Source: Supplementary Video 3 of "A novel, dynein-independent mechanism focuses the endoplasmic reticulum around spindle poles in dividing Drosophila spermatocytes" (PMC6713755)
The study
The authors film living spermatocytes in whole testes dissected from third-instar Drosophila larvae, going from late interphase into the first meiotic division, and test whether microtubule motors, chiefly dynein, control where the endoplasmic reticulum (ER) lies.

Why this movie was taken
It shows a spermatocyte in which dynein heavy chain is knocked down by germ-cell-specific RNAi (Dhc64C RNAi); a control cell is shown in another movie. Left panel, GFP-tubulin (microtubules) in grey; middle, RFP-KDEL (ER lumen) in grey; right, merge with tubulin green and ER red. At the start the centrosomes are at the upper cortex of the cell. Confocal, one image every 2 min, 40 frames; stacks were taken at 1 µm steps, but whether a single plane is shown is not stated for this movie. The printed clock runs from -42 to 36 min relative to nuclear envelope breakdown (NEB), defined as the first notable rise of GFP-tubulin signal in the nucleus. Scale bar 5 µm.

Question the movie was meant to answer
With dynein suppressed, how are the ER and the microtubules arranged relative to each other, and does this change over time?

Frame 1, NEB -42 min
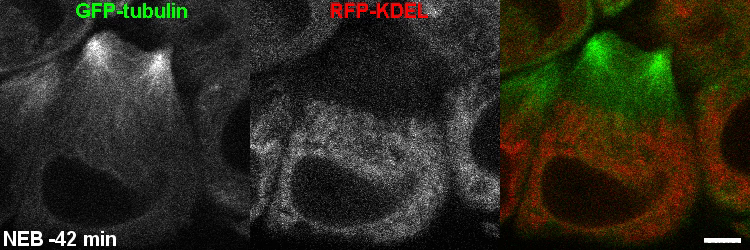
The cell is a primary spermatocyte late in its long meiotic G2, 42 minutes before nuclear envelope breakdown, when the ER and microtubules must be arranged for a division that will share both between daughters. Its centrosomes anchor microtubule minus ends, with plus ends growing outward. The ER, whose lumen RFP-KDEL fills, is continuous with the nuclear envelope. In fly spermatocytes generally, centrosomes docked at the cortex later move to the nucleus and become spindle poles, and ER gathers around asters and spindle. Dynein, which walks toward minus ends, is a candidate for pulling ER in that direction and also helps tether centrosomes to nuclei; here its heavy chain is depleted.

At this moment both centrosomes are still at the cortex, close together, each beneath a small peak in the cell surface and sending a dense fan of microtubules inward. The nucleus lies far off near the opposite side and excludes GFP-tubulin, so its envelope is still a barrier. ER surrounds the nucleus but is almost absent from the aster-filled cytoplasm, ending where the fans thin out. ER thus lies toward the microtubules' plus ends, possibly because outward transport goes unopposed, though simple exclusion by dense asters could look the same.

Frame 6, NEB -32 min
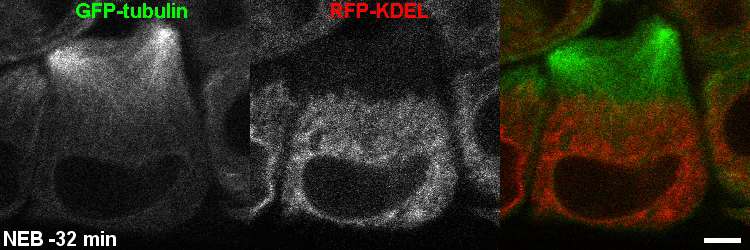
The two centrosomes are separating, an early step toward building a bipolar spindle, but they remain at the cortex instead of approaching the nucleus. The gap between them widens from roughly 9 to 14 µm over these 10 minutes, mostly because one centrosome slides steadily along the cortex to the cell's shoulder, its fan swinging to point across the cell. Separation therefore proceeds under this knockdown, perhaps driven by kinesin-5, cortical actomyosin or residual dynein; the movie cannot say which.

The ER does not follow either centrosome inward. Its edge, uneven before, levels into a front running across the cell between the asters and the nucleus, and the whole front advances about 2 to 3 µm toward the asters, most beneath the other centrosome, which has risen. It still stops where the fans thin, so the asters probably help set its limit, by plus-end-directed transport or exclusion. The kidney-shaped nucleus keeps its hollow toward the asters, filled with ER, and still excludes tubulin: its barrier holds.

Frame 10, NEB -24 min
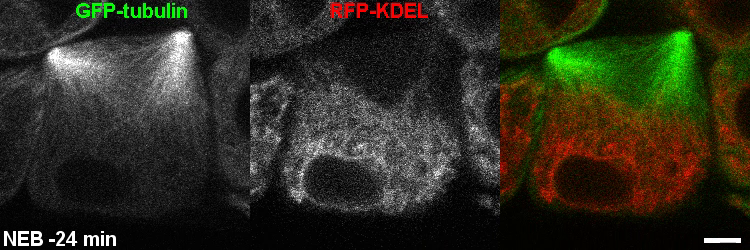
The centrosomes appear to be maturing into stronger microtubule organizers while the ER begins to push into their asters. Both asters brighten and their bright cores nearly double in area, and long individual bundles stand out. Neighbouring cells brighten only by about 10%, so imaging gain is a minor part of this; recruited γ-tubulin probably increases nucleation before division. Separation pauses near 14 µm until -26 min, then resumes to roughly 16 µm, and neither centrosome moves toward the nucleus.

The ER boundary, level at first, now follows the shape of the two asters. One fan points across the cell, and beneath it ER has risen until a thin haze, about half as dense as perinuclear ER, lies 2 to 3 µm from its centrosome. At the other, inward-pointing fan, the ER edge is indented between the asters, and a faint strand starts up the fan's inner flank at -24 min. ER is thus no longer confined to the plus-end reaches, so dense microtubules do not simply exclude it.

The nucleus still excludes tubulin. Its profile is smaller and rounder, and the neighbouring cells' profiles change too, so this probably reflects a different optical section rather than nuclear shrinkage.

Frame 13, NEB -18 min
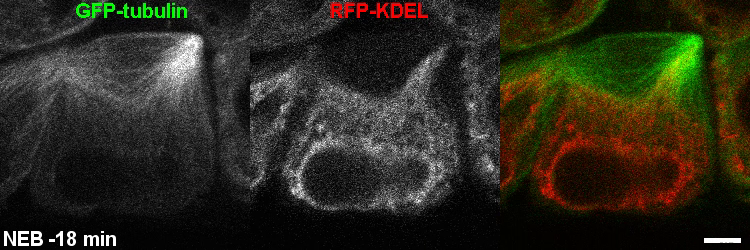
ER now reaches into both asters, extending along microtubules toward their minus ends despite the dynein knockdown. By -22 min, with both centrosomes in focus about 17 to 19 µm apart, RFP-KDEL at nearly perinuclear density fills the inner side of the fan that points across the cell, to within about 1.5 µm of its centrosome. In the same frame a faint strand has climbed the inner flank of the other fan, and by -18 min it has brightened more than twofold with its tip about 2 µm from that centrosome. Both centrosomes thus gain ER within about 6 minutes, before the nucleus opens. Residual dynein, another minus-end motor such as a kinesin-14, or attachment to moving microtubules could carry it inward.

Most ER still stays around the nucleus, and its edge sags between the asters beneath arching microtubules, leaving the cytoplasm between them and the cortex nearly ER-free. That hollow suggests that microtubule arrangement shapes where ER can enter.

From -20 min the first centrosome drops out of view while the nuclear profile broadens, probably because the optical section shifted, so aster weakening or nuclear growth cannot be inferred, and that aster's ER can no longer be followed. The nucleus still excludes tubulin.

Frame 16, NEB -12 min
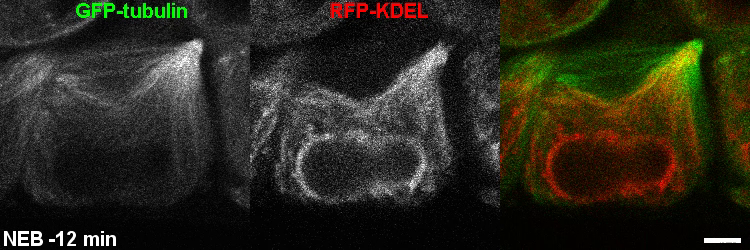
ER is now accumulating toward the minus ends of one aster, becoming a broad population rather than a thin strand. The strand reaches almost to the cortical centrosome by -16 min, then widens into a wedge over the next 4 minutes as RFP-KDEL fills the fan's inner half and brightens at its tip, about 1 µm from the centrosome. Its persistence through several frames makes a focus artefact unlikely. Depleting Dhc64C therefore has not abolished ER movement toward centrosomes; residual dynein, another minus-end motor or attachment to microtubules could account for it.

The remaining ER is also becoming organized along microtubules: faint strands run down both flanks of the nucleus, parallel to long microtubules extending past it. The cytoplasm beneath the cortex between the asters stays ER-poor although microtubules cross it, so their presence alone is not enough to recruit ER.

The visible centrosome remains cortical, far from the nucleus, consistent with impaired dynein-dependent tethering. The nucleus still excludes tubulin.

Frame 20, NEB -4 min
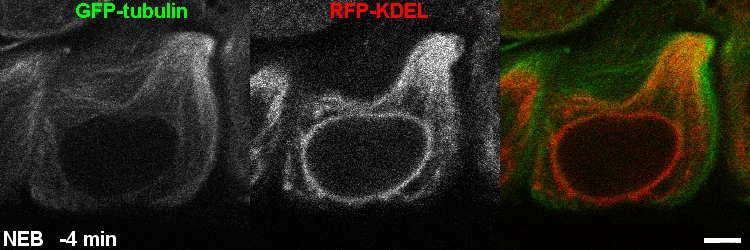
ER keeps gathering toward the minus ends of the visible aster, now forming a broad cap at the cortex beside the centrosome. The pointed RFP-KDEL wedge thickens from about 2 to 5 µm near its tip, and brightens even as the tubulin focus softens, so a general focus gain is unlikely. Minus-end-directed ER transport or capture therefore persists under this knockdown, perhaps through residual dynein or another minus-end motor.

The cap stays continuous with perinuclear ER through strands along the fan, and the ER between nucleus and asters thins, as if drawn into the cap, although the enlarging nuclear profile could also contribute. ER fills the fan's inner side, while microtubules along the outer cortex remain ER-poor, so the two networks still overlap only partly.

The neighbouring cell develops a similar bright ER mass, suggesting a shared premeiotic response. The nucleus still excludes tubulin behind a smooth, unbroken rim, so this gathering precedes envelope breakdown, with the centrosome still cortical.

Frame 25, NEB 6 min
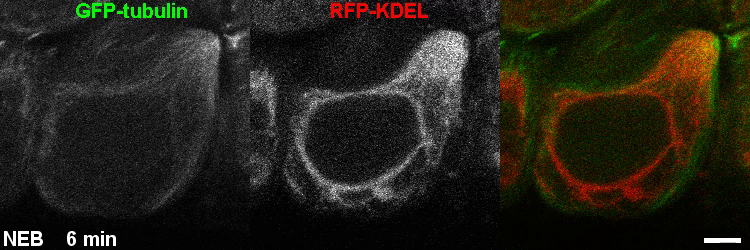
The nuclear envelope loses its permeability barrier over this interval, yet its membranes stay in place. GFP-tubulin in the nucleus, flat until 0 min, roughly doubles by 6 min and reaches about 70% of the level in the surrounding microtubule-rich cytoplasm, while RFP-KDEL still outlines the nucleus as a nearly continuous rim. Tubulin therefore probably enters through disassembling pores or small gaps; in fly spermatocytes the envelope is known to become fenestrated at this stage without disappearing, including in cells whose centrosomes are held at the cortex [PMC317275]. The rim loses its smooth oval shape and becomes angular, with a corner on the aster side by 6 min, perhaps because the envelope is softening or being pulled by microtubules or attached ER.

The ER cap persists beside the cortical centrosome, still joined to the rim. Along the nucleus's aster-facing side, ER and arching microtubules shift together, and the ER layer closes onto the envelope, suggesting physical coupling.

Aster microtubules look fainter and less distinct, through remodelling, bleaching or focus. No spindle is visible in the nucleus, and the visible centrosome has not approached it.

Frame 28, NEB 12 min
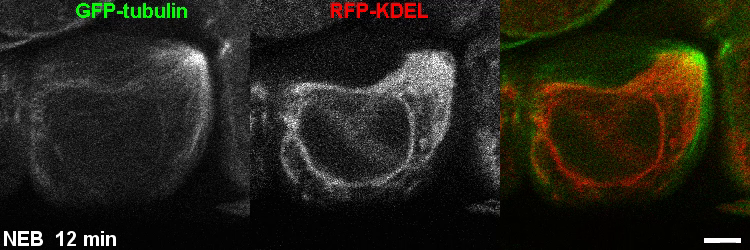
The visible aster regains strength after envelope breakdown, and ER lines its inner face instead of spreading evenly over it. From 10 min the cortical centrosome brightens and its microtubules gather into a dense sheaf along the adjacent cortex, probably from renewed nucleation, although focus could contribute. The ER cap persists, and RFP-KDEL fills a continuous band extending from it down the cell's flank, parallel to the microtubules. The outermost microtubules remain ER-poor, so the networks align while overlapping only partly.

The cell's shoulder, carrying centrosome and cap, retracts about 3 µm between 8 and 12 min. That probably reflects cortical rounding or a focus change, not centrosome movement to the nucleus: the centrosome stays cortical.

RFP-KDEL now appears inside the nuclear outline, as faint haze at 10 min and a diagonal band at 12 min. Membrane may be folding or invading inward, but a grazing section through the envelope could look the same. The rim persists, and no spindle is visible within it.

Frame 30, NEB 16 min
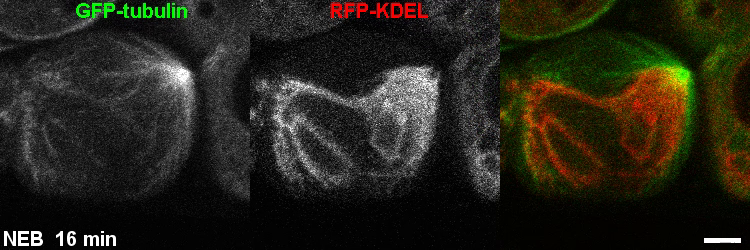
The ER is now partitioning the former nucleus. By 14 min, the diagonal band seen earlier resolves into paired RFP-KDEL sheets crossing the nuclear outline, and by 16 min they bound two separate pockets, a long one far from the aster and a smaller one beneath the ER cap, with an ER-poor gap between them. This favours infolding of a loosened envelope over a simple grazing section, though single sections cannot show how the pockets connect. The sheets may wrap separate bivalents, but chromosomes are unlabelled.

Faint microtubules follow the far pocket's membranes, and others arch along the aster-facing ER edge, so pulling or pushing on attached membranes could deform the envelope. No bipolar spindle is visible.

The cap thickens down around the nearer pocket as its centrosome sharpens. Yet microtubules spreading from that centrosome beneath the opposite cortex remain almost ER-free: ER still occupies only one side of the aster, and the centrosome stays cortical.

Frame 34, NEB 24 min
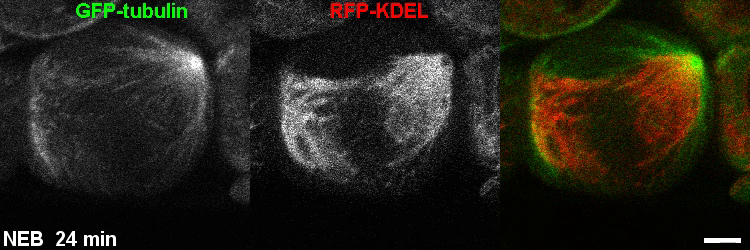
The ER is becoming polarized into two masses on opposite sides of the cell, as if being apportioned before division. Until 20 min the sheets still bound pockets, and new sheets divide the pocket nearer the visible centrosome. Fine microtubules fanning from that centrosome run along these sheets, strengthening the case for physical coupling. By 22 min the large clear pockets have closed. RFP-KDEL fills a broad mass under the centrosome and a fringed one against the far cortex, where slits between sheets still mark what is left of the long pocket at 24 min. An ER-poor middle about 7 µm wide separates the masses, crossed mainly by a thinning strand along its aster-facing edge. Neighbouring cells look much the same before and after, so real remodelling probably contributes, although a small shift of section could exaggerate it.

The far mass lies beside a microtubule-rich cortex, although no centrosome is in view there to explain it. ER now presses closely around the visible centrosome, while the microtubules arching beneath the cortex above remain ER-free, so ER fills only the inner side of this aster. The centrosome remains cortical, and no compact bipolar spindle is visible.

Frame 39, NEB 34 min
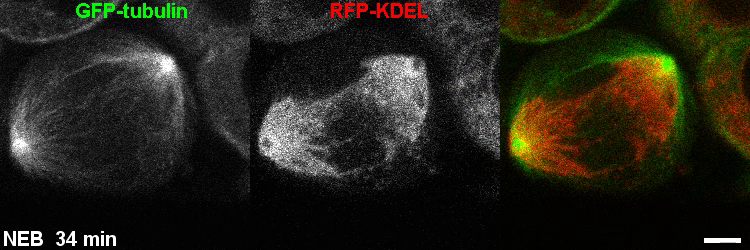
The ER's two masses are now each gathered on an aster, so the cell has a roughly bipolar ER arrangement despite the dynein knockdown. The far mass is drawn into converging RFP-KDEL strands by 28 to 30 min. A strong microtubule focus then emerges at its tip at 32 to 34 min, about 22 µm from the other centrosome. It is almost certainly the second centrosome, out of view since -20 min, coming back into the optical section, which explains the far mass. ER that had entered this aster early is therefore still, or again, gathered there. Minus-end-directed ER gathering thus works at both poles, through residual dynein or another mechanism.

ER surrounds the original centrosome more closely, but microtubules arching beneath the cortex between the poles stay ER-poor.

Both centrosomes remain cortical, and microtubules span the sparse middle without forming a compact spindle. A short microtubule rod (26 to 28 min), then a small ring (30 to 32 min), appears within the former nuclear region beside ER; it fades by 34 min. In other spermatocytes whose centrosomes are held at the cortex, microtubules start near the remaining nuclear membranes, away from the asters [PMC317275], so this is probably such local nucleation, perhaps around a bivalent, but no spindle grows from it here.

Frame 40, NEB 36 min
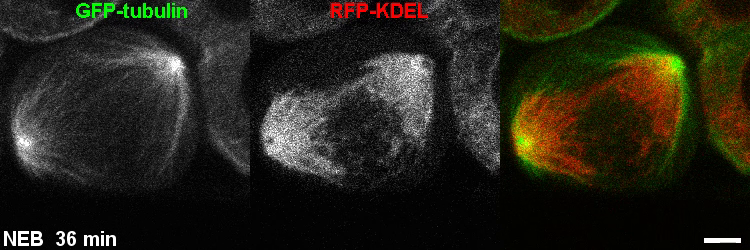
The ER keeps its two-pole arrangement as the movie ends, with both masses still gathered on asters whose centrosomes remain cortical and about 23 µm apart. In these last two minutes, the thin ER connection along the lower side of the former nucleus fragments and the RFP-KDEL strands in the middle break into faint patches, while the bridge on the opposite side persists. The ER is therefore not yet fully divided, and part of this thinning could come from a small focus shift.

The microtubule sheaf from the original centrosome extends farther along the flanking cortex, with ER packed against its inner face but little beyond it. No compact spindle or cleavage furrow is visible.

Over the whole movie, ER changes from surrounding the nucleus and avoiding the asters to occupying their inner, minus-end regions. Dynein depletion thus does not prevent ER gathering at the poles, though residual dynein cannot be excluded. The study's control cell shows what differs: its ER fills the cytoplasm among the cortical asters from the start and concentrates at centrosomes only from about -10 min, once they sit beside the nucleus, and it has a compact spindle by 10 min. The early ER exclusion, the stranded centrosomes and the missing spindle are therefore the likely defects, while ER arrival is not late. The absent furrow says little, because the control furrows only at about 44 min.

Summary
In this spermatocyte, ER first avoids the asters and then gathers at both of them, although the centrosomes never leave the cortex. From -42 to -26 min, paired centrosomes anchor dense fans at the cortex and separate from about 9 to 14 µm, while ER stays around the distant nucleus. Between -24 and -22 min, as the asters brighten, ER enters both: it comes within about 1.5 µm of one centrosome and climbs the other fan as a thin strand. The first centrosome then leaves the optical section; at the other, ER forms a broad cap by -4 min. The nucleus still excludes tubulin, so gathering precedes envelope breakdown, suggesting a cell-cycle change that lets ER engage microtubules. Tubulin enters gradually from 0 to 6 min while the membrane rim persists. From 12 to 20 min, membrane sheets divide the former nuclear region into pockets. By 34 to 36 min ER lies in two masses around opposite asters, about 22 to 23 µm apart. The centrosomes remain cortical whenever visible, and neither a compact spindle nor a cleavage furrow appears.

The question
The movie answers the descriptive question clearly, but the mechanism only partly. ER and microtubules are largely segregated early (-42 to -26 min), with ER toward plus ends. Their relation then changes: ER enters both asters by -22 min, caps the visible one by -4 min, and surrounds both at 34 to 36 min. Overlap stays incomplete, because microtubules beneath the cortex remain ER-poor. In the study's control cell, ER mixes with the cortical asters throughout late interphase and concentrates at centrosomes from about -10 min, after they reach the nucleus. The early segregation therefore looks like an effect of dynein loss, as expected if outward transport goes unopposed, whereas late gathering at poles survives and is not delayed. A second knockdown cell in the study behaves similarly: ER is absent near a cortical centrosome at first and reaches it by about -13 min. A mechanism switched on near M phase, other than dynein or needing little of it, probably moves the ER. Residual dynein, few cells and focus shifts, which hid one centrosome from -20 to 30 min, limit the conclusion.

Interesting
First, ER occupies only the inner side of each aster, leaving cortical microtubules nearly bare (-4 to 36 min). The control also has ER-poor microtubules beneath the cortex between its poles after envelope breakdown, so this is probably normal. Microtubule populations may differ in modification or bound proteins, or connection to perinuclear ER may restrict spreading. The pattern is fairly certain, the cause unknown. Staining for tubulin modifications and cutting the ER bridge by laser would help.

Second, ER sheets form pockets inside the former nucleus (14 to 20 min), and a tubulin rod and ring appear there (26 to 32 min). The control keeps one open cavity around its spindle. Membranes may fold in because no spindle holds them apart, and may wrap bivalents; nucleation near envelope remnants is known when centrosomes stay cortical [PMC317275]. Confidence is moderate for pockets, low for wrapping. Labelled histone and lamin in full stacks would test this.

Third, tubulin enters the nucleus although the visible centrosome is far away and the rim looks intact (0 to 6 min). Fenestration of a persisting envelope, also reported in cells with cortical centrosomes [PMC317275], probably suffices without asters tearing it. Confidence is moderate, since the other aster was out of view. Labelled nucleoporins and different-sized dextrans could test it.

